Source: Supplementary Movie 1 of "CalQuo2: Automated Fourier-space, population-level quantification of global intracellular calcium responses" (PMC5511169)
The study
The authors present software that measures whole-cell calcium signals in many single cells at once, and test it on Jurkat T cells (a human T-cell line) engineered to carry the 1G4 T-cell receptor and CD8, placed on glass carrying different ligands or none.

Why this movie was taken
It is the recording for glass coated with UCHT1, an anti-CD3 antibody; other movies show other ligands and uncoated glass. Cells are loaded with the dye Fluo-4 AM (shown in grey, brighter when calcium rises; brightness also depends on how much dye each cell took up). Single panel, spinning-disk confocal, 10x objective, 37 °C. A sparse set of labelled cells was put down first for focusing; the main batch was pipetted on after recording began. Ionomycin, a calcium ionophore, was added for the last 100 of 1000 acquired frames (from about 738 s). Acquired at 0.82 s per frame; this file holds 298 frames, with the printed clock running from 0 to 811.80 s. Scale bar 100 µm.

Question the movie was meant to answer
Does calcium change in individual T cells on this surface, when, in how many, and with what time pattern?

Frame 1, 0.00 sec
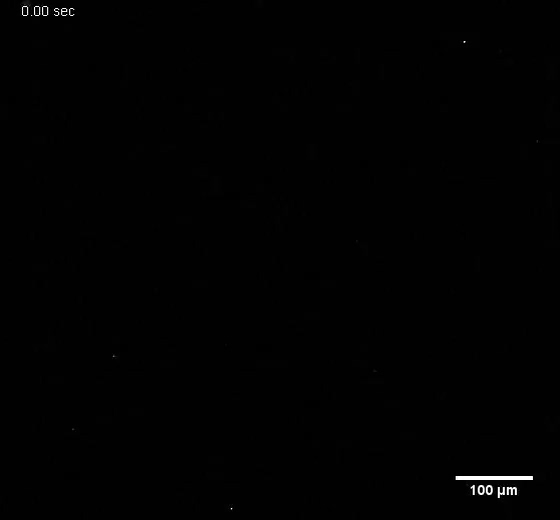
The system is a Jurkat T cell meeting a surface that can trigger its antigen receptor without any antigen. UCHT1 on the glass binds CD3, the signalling subunits attached to the 1G4 receptor. From other work, CD3 engagement lets Lck phosphorylate its tails, ZAP-70 docks there, and LAT-associated PLCγ1 produces IP3. IP3 opens calcium channels in the endoplasmic reticulum; as that store empties, STIM1 opens Orai1 in the plasma membrane, and the resulting influx can sustain the signal while pumps work to restore rest. Fluo-4 reports the net cytosolic result, so the experiment asks which cells respond after landing, how soon, and whether they spike, oscillate or plateau. Ionomycin, which bypasses the receptor, will later show whether dye-loaded cells can still report a rise.

At time zero the experimental population has not arrived, and no focusing cell can be recognised in this field either. The few fixed specks are only 3–5 µm wide, and the brightest sit at the same places in the recordings on other surfaces, so they are camera defects rather than T cells. The empty dark field therefore means absent cells, not quiet ones, and it gives no Fluo-4 baseline: each cell's resting level will have to be read after it lands.

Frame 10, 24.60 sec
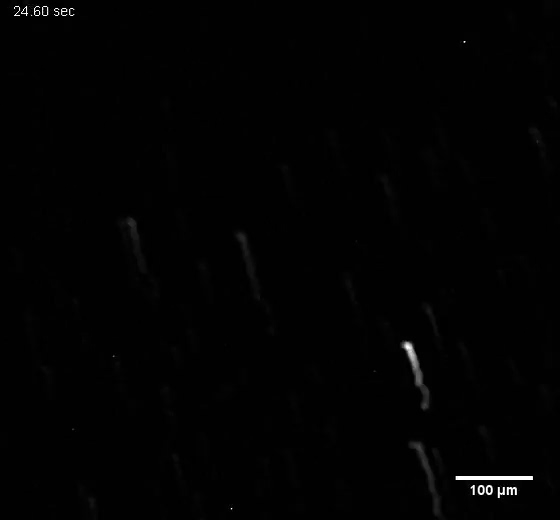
The main batch of T cells is now arriving, carried by the flow from the pipette and not yet signalling from the glass. One faint streak appears at about 21 s, and by 24.6 s dozens run nearly parallel across the field. Each is roughly a Jurkat cell wide, and the clearest are 80–100 µm long. Several have a kink and a fainter second segment, so each is probably a single cell smeared over two or more of the roughly 0.8 s exposures combined in this frame. That gives a speed of about 30–100 µm/s, well over a hundred times faster than T cells usually crawl, and the shared direction points to fluid drag. At that speed, stable CD3–UCHT1 contact is unlikely.

The streaks differ greatly in Fluo-4 signal, but dye load, distance from focus and speed all alter it, so the brightest one is not evidence of triggering.

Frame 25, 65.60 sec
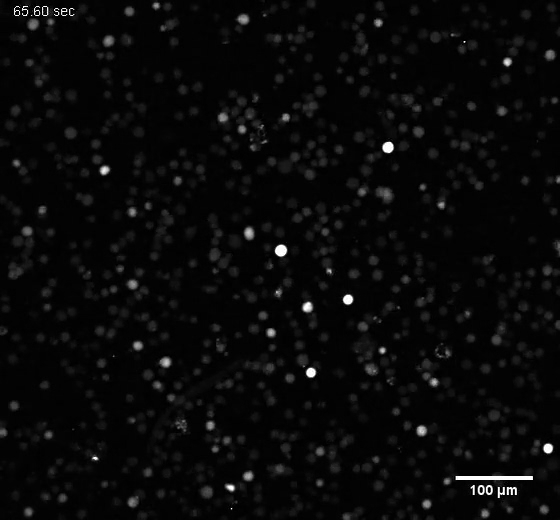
The T cells are now settling onto UCHT1, so receptor contact is possible but staggered. Distinct round cells have replaced the streaks by about 33 s, and several hundred cover the glass by 65.6 s. Cells that drifted a few µm/s at first almost stop by about 50 s; fading flow and CD3 binding could both explain this, since neither adhesion nor spreading is resolved here.

Most cells stay dim after landing, with no population-wide Fluo-4 rise. From other work, calcium commonly lags receptor engagement by seconds to tens of seconds, while the signal passes from Lck and ZAP-70 to PLCγ1 and IP3, so early silence does not mean UCHT1 has failed.

The few very bright cells are already bright when first seen, and those seen earliest stay so. They probably arrived with high calcium, through damage or handling, or with more dye, so they should not be counted as responders. A few grainy, broken-edged cells may be dying or hold dye in their organelles.

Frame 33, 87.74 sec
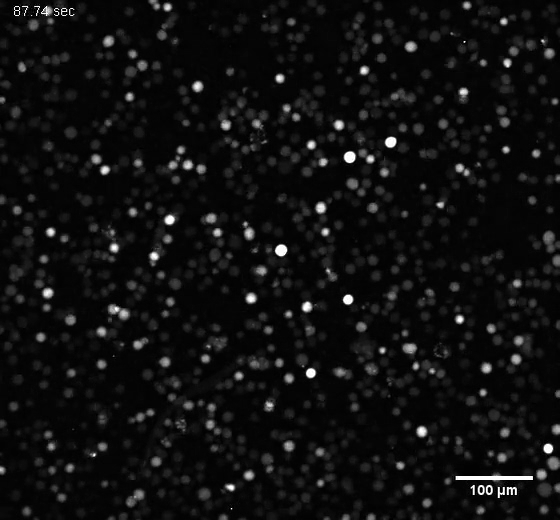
The T cells have begun a staggered calcium response, with individual cells switching on at different moments. Many of the several dozen newly bright cells occupy sites that held only dim cells at 65.6 s. One brightens by 68 s and stays bright to 87.7 s, while others join near 74, 80 and 85 s. Rises that fit within one to three sampled frames (about 3–9 s) point to a threshold. Probably, once CD3 signalling yields enough IP3, its receptors open cooperatively and empty the store, and Orai1 influx then holds calcium up. Spread in landing time and receptor engagement would explain the stagger.

Two moderately bright neighbours dim by about 74 s, and another cell brightens then fades over some 6 s, so some signals may be brief, though drift out of focus could mimic this. Cells are still arriving. At least one very bright cell drifts in already bright, so not every bright cell is a responder. Most remain dim, but about one cell in eight is now at least four times above its later resting level, against roughly one in eighty at this time in the recording on uncoated glass. UCHT1 therefore probably drives most of this early wave.

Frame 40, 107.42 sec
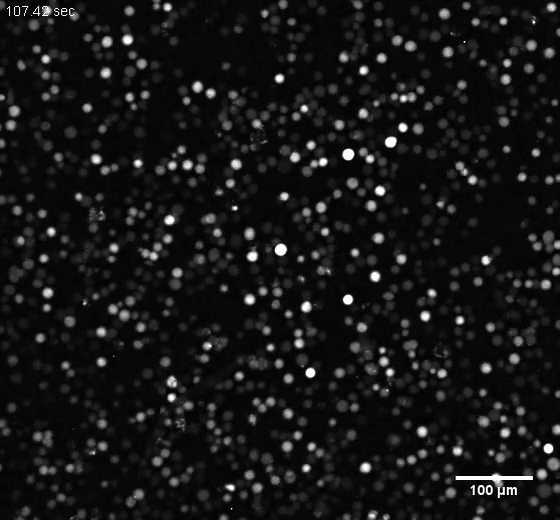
The T cells are being recruited into the calcium response faster now. Many more are bright at 107.4 s, among them cells at sites that held only dim cells at 87.7 s. Individual onsets remain abrupt: two neighbours rise between 101.7 and 104.1 s and stay high. Nearby dim cells do not follow, so each cell probably crosses its own CD3 signalling threshold rather than relaying a wave.

The time pattern is also emerging. One cell switches on by 90.2 s, holds through 92.7 s, then is visibly dimmer by 99.2 s yet still above its start. Several responders bright at 87.7 s have likewise dimmed. An initial peak followed by a lower level fits store release, then Orai1 influx balanced by calcium pumps, though Fluo-4 cannot separate these sources. Others remain high.

One cell brightens while still drifting about 2 µm/s, so firm arrest may not be required. The brightest early cells barely change, supporting their exclusion.

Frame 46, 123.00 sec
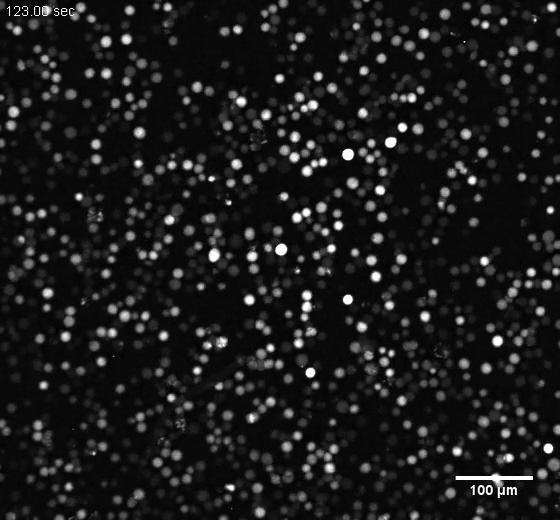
The T cells are still entering the calcium response one by one, while earlier responders come down from their peaks, so the population is now a mixture of phases. Within one crowded patch, neighbours switch on separately, by about 110, 115 and 120 s, and most of them are still bright at 123 s. That staggered local recruitment again suggests each cell times its own CD3 signal, although clustered landing could bring neighbours close together in onset.

Several cells bright at 107.4 s have dimmed while staying in place, which favours falling calcium over cell movement. Pumps and closing release channels probably trim the first peak, leaving a lower, influx-supported level.

One large, oval cell brightens by 114.8 s, dims at 117.3 and 119.7 s, then is bright again by 123 s. This could be repeated store release, but the rhythm is fast for Jurkat oscillations, and its shape could mean two overlapping cells. Many cells remain dim, whether late, non-responding or poorly loaded.

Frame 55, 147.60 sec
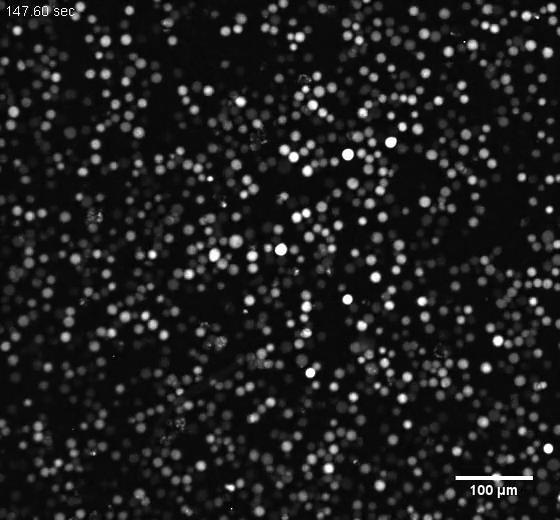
The T cells are still joining the calcium response about three times faster than they leave it, so the population keeps climbing even while early responders settle. Roughly half of the tracked cells are now at least three times above their later resting level. Several cells bright at 123 s are much dimmer by 147.6 s at the same sites, probably because store release wanes and pumps outpace the remaining influx.

New onsets differ in speed. One cell is still dim at 131 s, bright by 136 s and stays high. A large cell beside a steady, very bright oval one climbs more gradually, from dim at 125 s through an intermediate level at 131 s, then holds through 147.6 s. Its slower rise may reflect weaker IP3 production or a gradual shift into focus, so not every onset looks switch-like.

One cell bright at 123 s dims from about 131 to 142 s, then is bright again at 147.6 s. This may be a second calcium rise, but one cycle in a crowded patch does not establish oscillation. The initially brightest cells remain nearly constant.

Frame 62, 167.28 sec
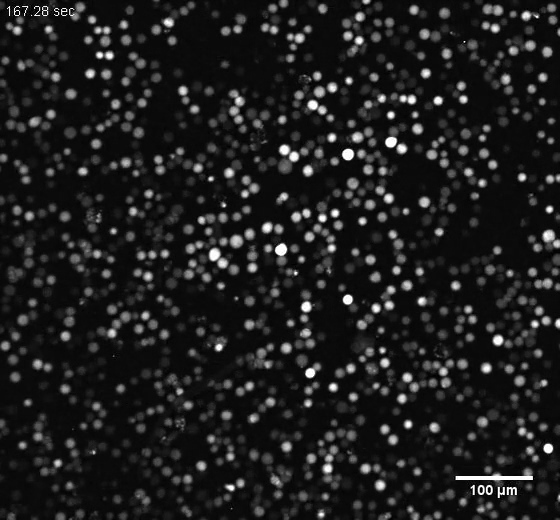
The T cells now reach the height of the population response: about half of them are at least three times above their later resting level at once, against about a fifth on uncoated glass at the same time. They keep turning over within it, because a first wave is relaxing while slightly more late entrants still switch on, so brightness averaged over the field would hide opposite single-cell changes. Several bright cells fade in place over roughly 10–20 s. One beside a very bright cell drops mostly by 158 s; another stays bright to about 152 s, then declines through 167 s. Both remain visible at intermediate levels, fitting reduced store release with pumps partly offset by Orai1 influx.

Onsets still vary in speed. A cell next to an unchanging bright one appears at 150 s and stays on, while another rises between about 161 and 167 s. A large, faint cell brightens slowly from about 158 s without reaching a sharp peak, perhaps through weaker CD3 signalling or a shift in focus.

None of these cells visibly completes a repeated cycle, so asynchronous peak-and-decay remains better supported than oscillation.

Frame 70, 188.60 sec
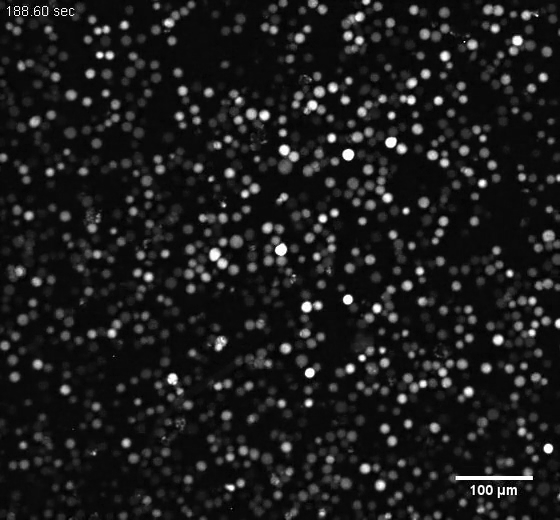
The T cells are now leaving the calcium peak faster than new ones enter it, so the first wave is mostly relaxing. Many cells that held intermediate Fluo-4 levels at 167 s are darker in place by 188.6 s, by a similar proportion across the whole field. One bright responder fades over about 15–20 s, probably as its store release ends and pumps exceed Orai1 influx. Landed cells that have not responded keep their dim level through the same interval, and new onsets continue, so bleaching or a focus change explains little of the dimming: calcium itself is falling.

Of two adjacent cells, one switches on between 167.3 and 169.7 s and the other by about 180 s; both remain high at 188.6 s. That 10 s gap again suggests separate thresholds, though local influence is not excluded.

The fading responder and one other bright cell also become uneven in outline, perhaps through blebbing or cell overlap, so part of their signal change may not be calcium.

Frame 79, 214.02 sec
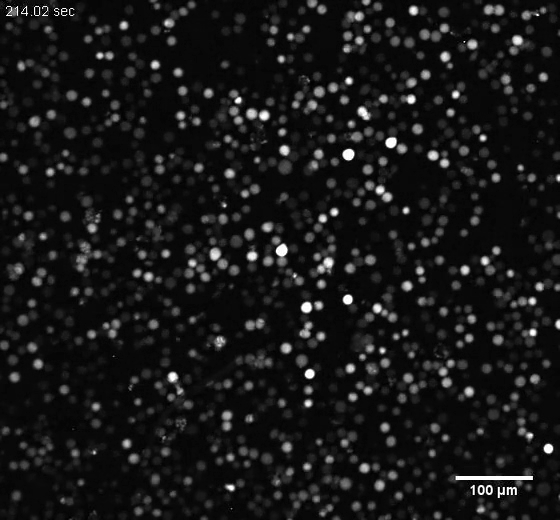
The T cells are still relaxing as a population while a smaller number of new calcium responses start. Many intermediate cells are dimmer in place by 214 s, and a strong responder near the field's edge has fallen to a faint level, so for most cells Orai1 influx is probably not holding calcium near its peak. Unresponsive neighbours hold their level, which leaves bleaching and focus little room.

The late responders differ in persistence. One cell goes from dim to bright between 188.6 and 191.1 s and stays high through 214 s; others rise between 191.1 and 196.8 s and between 202.5 and 205.8 s, and also hold. Another peaks near 202.5 s but is lower by 205.8 s, too brief for a plateau.

The very bright oval cell, which could have passed for one of the constant cells, has also begun to dim. It lit only at about 115 s, so it was a responder that held a plateau for more than 80 s, and its history rather than its brightness identifies it.

One irregular, grainy cell brightens at 196.8 s, dims, and brightens again by 214 s. Movement or overlap in its crowded patch could explain this as well as a second calcium release, so oscillation remains unproven.

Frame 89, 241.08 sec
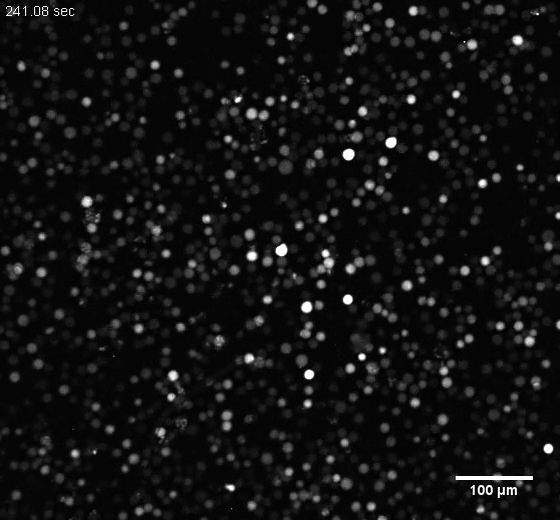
The T cells keep relaxing from their calcium peaks while a thin supply of late responders switches on. Many cells bright at 214 s are dimmer in place by 241 s. One large responder near the field centre fades step by step over the whole interval, and two adjacent bright cells also decline to low levels. Such slow decay probably reflects pumps outpacing a weakening Orai1 influx; cells that never responded hold their level, so bleaching adds little.

New onsets remain abrupt. One cell brightens by 219 s and is still on at 241 s; two others rise between 226 and 232 s and largely hold; another appears between 235 and 241 s. A fifth is bright at 226 s but clearly lower by 232 s, so brief and sustained responses coexist.

Most cells had landed by about 65–90 s, so staggered arrival alone, which I invoked earlier, probably cannot explain these onsets; differences in CD3 engagement or signalling threshold likely contribute. None of these cells completes a repeated cycle.

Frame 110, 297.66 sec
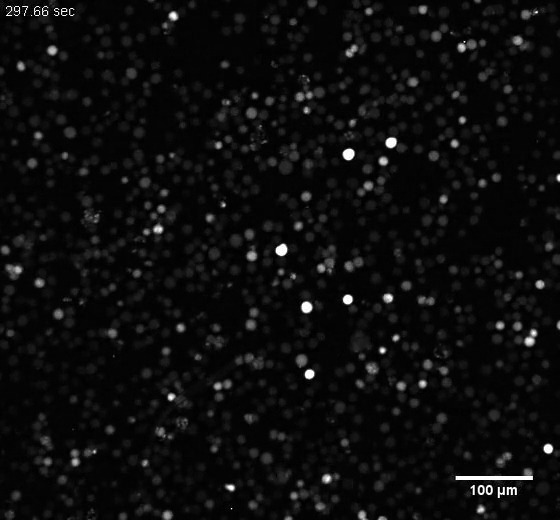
Most T cells have now come off their first calcium response, leaving a dim population with scattered late responders. Many cells at intermediate Fluo-4 levels at 241 s are darker in place by 298 s. Rates of fall differ: one bright cell drops within 10 s, while others take 30 s or more. The fast fall probably marks clearance after store release has stopped; the slow ones suggest Orai1 influx waning against the pumps. Cells that never responded do not darken, so this is not bleaching.

New onsets continue more than three minutes after most cells landed. Cells switch on between about 251 and 267 s, 267 and 279 s, and 279 and 290 s, and all three stay bright to 298 s. Another joins after 290 s.

Repeated rises are now better supported. One cell beside a fading neighbour is bright until 251 s, dims around 259–279 s, then is bright again by 298 s at the same site. A grainy cell brightens at 259–267 s and falls by 279 s. Refilled stores could release again, but one cycle is not sustained oscillation.

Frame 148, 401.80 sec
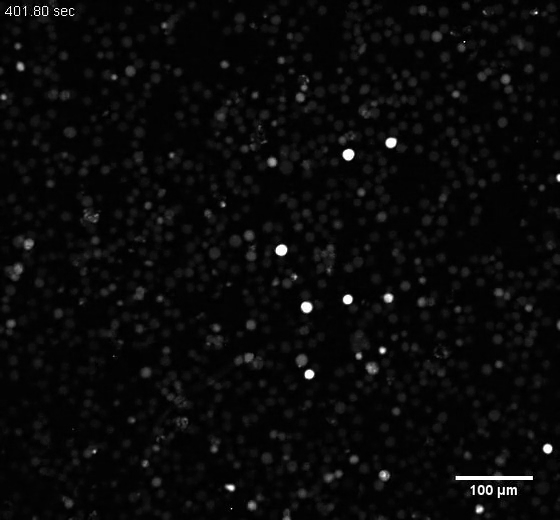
The T cells have largely left their first calcium peak, and some are now firing again. By 402 s most are dim and bright responders are sparse, so few cells sustain a high plateau on UCHT1. Cells that never responded keep their level, so the dimming is a fall in calcium rather than loss of dye signal.

Repeated rises are clearer. One cell is bright at 298 s, dim from 314 to 367 s, partly recovered by 386 s and bright at 402 s. A second peaks around 314–334 s, dims, then peaks again near 386 s; a third appears bright near 334 and 402 s. Intervals of roughly 50–100 s allow time for SERCA pumps to refill the store using Orai1 influx before IP3 receptors reopen. In other work, the oscillations that soluble anti-CD3 evokes in Jurkat cells need both store release and Orai entry (PMC10641176). I earlier favoured single peak-and-decay; that now looks incomplete, since a minority appear to repeat.

One grainy cell flares at 314 s and is dim by 334 s. Other cells become bright by 386 or 402 s, whether as first or repeat responses.

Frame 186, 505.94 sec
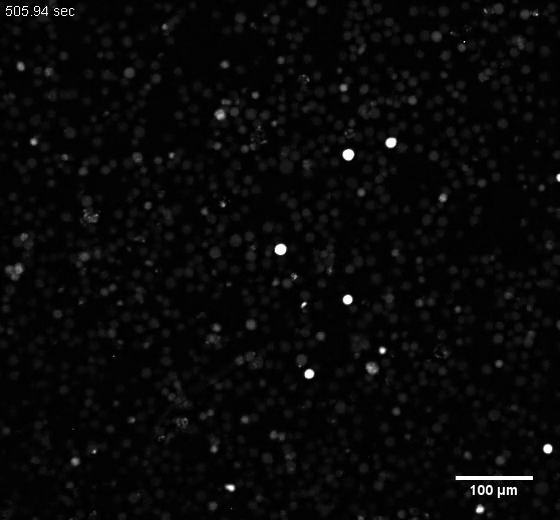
The T cells are now a mostly quiet population in which a minority fire repeated, unsynchronised calcium transients. One cell bright at 402 s is dim from 418 to 454 s, bright again at 470 s and dim by 490 s at the same site. Another is high at 437–454 s, low at 470–490 s, then high at 506 s. These gaps of about 50–70 s strengthen the case for oscillation, probably through renewed store release and refilling, although each shows only two peaks here. Other responses are brief: a cell bright at 402 s is dim by 418 s and does not return in these samples.

One of the constant, very bright cells collapses between 470 and 490 s, leaving only a small bright fragment at its site. Calcium clearance would dim the whole cell, so this is probably membrane rupture releasing trapped Fluo-4, though detachment leaving a remnant is possible. It fits my suspicion that some of these cells were damaged rather than UCHT1 responders.

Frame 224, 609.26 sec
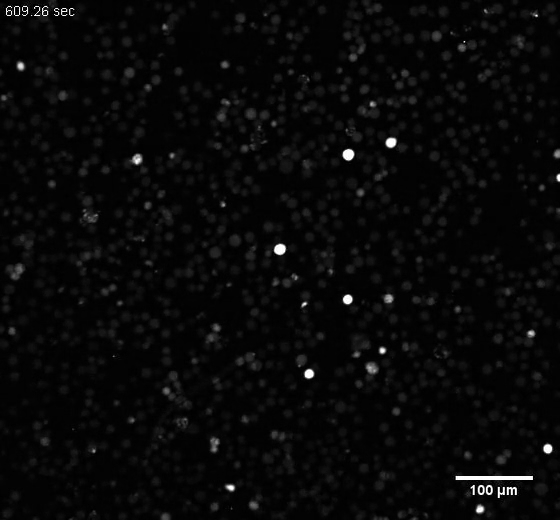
A minority of T cells keep firing repeated calcium transients, each on its own schedule, while most stay dim about nine minutes after landing. One cell is bright at 521 s, fades through 541 s, is dim at 558 s, then peaks again at 575 s and falls once more. A second is bright at 521 s, lower at 541 s and bright again at 558 s. A third sags from about 541 to 558 s and is higher than before by 593–609 s. The 35–55 s between the first two cells' peaks again suggests stores refilling through Orai1 and SERCA, then reopening of IP3 receptors, though sparse sampling could hide faster cycles. In other T-cell work, such oscillations can sustain NFAT activation.

Several other cells light up between 593 and 609 s. These late transients are not evidence that UCHT1 is still driving signalling, because cells on uncoated glass show more of them at this time: about one in nine is above twice its resting level there, against one in twenty-eight here. Orai1-dependent transients also occur in T cells without antigen (PMC5747518). The collapsed cell's fragment never refills, favouring dye loss or detachment over a calcium trough.

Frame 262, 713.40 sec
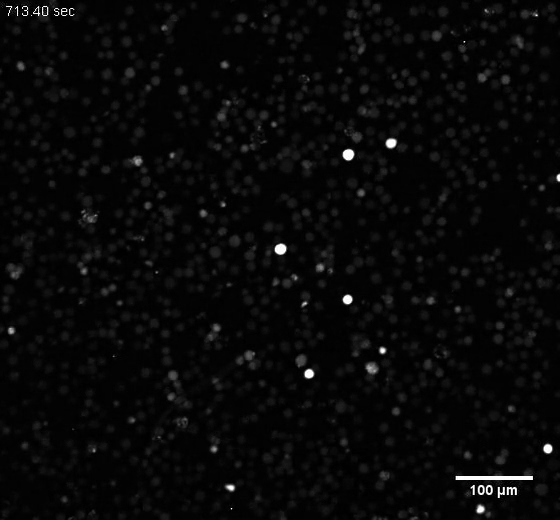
The T cells stay mostly quiet while a minority still fire unsynchronised calcium transients, more than ten minutes after landing. A cell near the field's edge is faint at 626 s, bright at 644 s, faint from 661 s and bright again at 713 s, about 70 s apart, consistent with another round of store refilling and release. A lumpy cell is bright at 609–626 s, dim at 644–661 s, bright at 677 s and then declines, although its outline could hide overlapping neighbours taking turns.

Other cells give isolated pulses. One beside a grainy cell lights only at 644 s; another peaks at 661 s and is gone by 698 s. By contrast, a responder next to a constant bright cell holds through 661 s and falls by 677 s, so sustained signals also end, probably as Orai1 influx drops below pump clearance.

Most transients are now modest, perhaps through weaker signalling or smaller store release; the dim cells hold their resting level, so bleaching is not the reason. Ionomycin should show whether the dim majority can still report calcium.

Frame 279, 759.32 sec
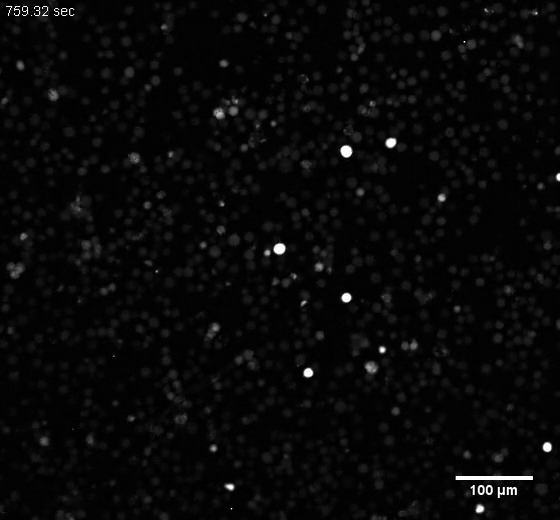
The T cells continue their scattered, unsynchronised calcium transients, with no population-wide ionomycin response by 759 s, although addition was due from about 738 s. Ionomycin carries calcium across membranes without needing CD3, so an effective dose should raise nearly all loaded cells within seconds. The drug probably has not yet reached these cells at sufficient concentration. Between 751 and 759 s several constant bright cells shift by a few micrometres and a grainy cell smears out of place, perhaps as added liquid disturbs the dish.

Individual responses still differ. One cell lights only at 722 s and another only at 739 s, whereas two neighbours switch on by 744 s and remain visible at 759 s. Another cell is bright at 722 s, weaker at 730 s and bright again by 759 s, perhaps renewed store release. A cell beside a constant bright one rises from about 751 s; this could be CD3 signalling or early ionomycin. The dim majority therefore remains untested.

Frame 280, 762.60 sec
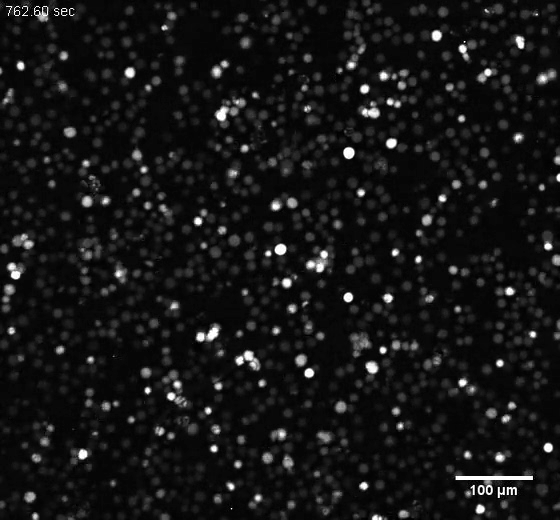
The T cells now raise calcium together: within 3.3 s the typical cell doubles its Fluo-4 signal, and nearly nine in ten anchored cells across the whole field gain at least half again over their level of the preceding minutes. This synchrony contrasts with the scattered earlier transients and fits ionomycin reaching the cells, carrying calcium in from the medium and out of stores without needing the receptor. Orai1 may add influx as the stores empty.

The rise is uneven. Some cells, including a trio of touching neighbours, become very bright, while most move only from very dim to dim, an obvious gain relative to their own rest but a small one beside the brightest cells. Local drug arrival, dye load and store content could all set this. Small shifts and streaked outlines show liquid moving, so shear may contribute and a few bright cells may be displaced ones.

The dim cells, including those that never answered UCHT1, therefore did hold working Fluo-4; their quiet reflected low calcium rather than poor loading or bleaching. The constant bright cells barely change, as expected if their signal was already saturated.

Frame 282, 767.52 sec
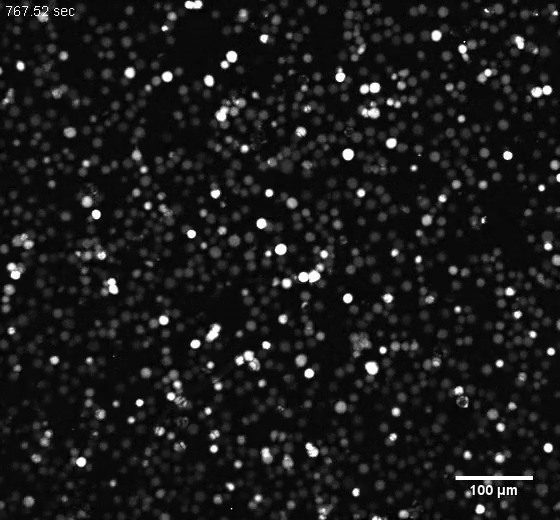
The T cells keep gaining calcium signal under ionomycin while a loosely held minority is swept along. Anchored cells are the better test, because they stay in place and in focus: their typical signal climbs from about twice their earlier level at 762.6 s to about 2.6 times by 767.5 s, so the drug is still taking effect across the field. Most of them remain far dimmer than the brightest cells, and dimmer than they were at the height of the UCHT1 response, perhaps because the dose reaching them is low, stores are partly empty, or dye has leaked.

A few dozen cells slide together in one direction. They look soft-edged at 762.6 s, travel roughly 15–30 µm, slowing from about 8 to 4–5 µm/s, and many end as the sharpest, brightest cells in the field. Passive drag on loosely held cells explains the shared direction, and ionomycin raising calcium could explain the signal, but sinking into focus would also brighten them.

One moved cell now shows a bright rim around a darker interior, perhaps membrane damage or dye exclusion, though defocus is possible. The steady, very bright cells scarcely change.

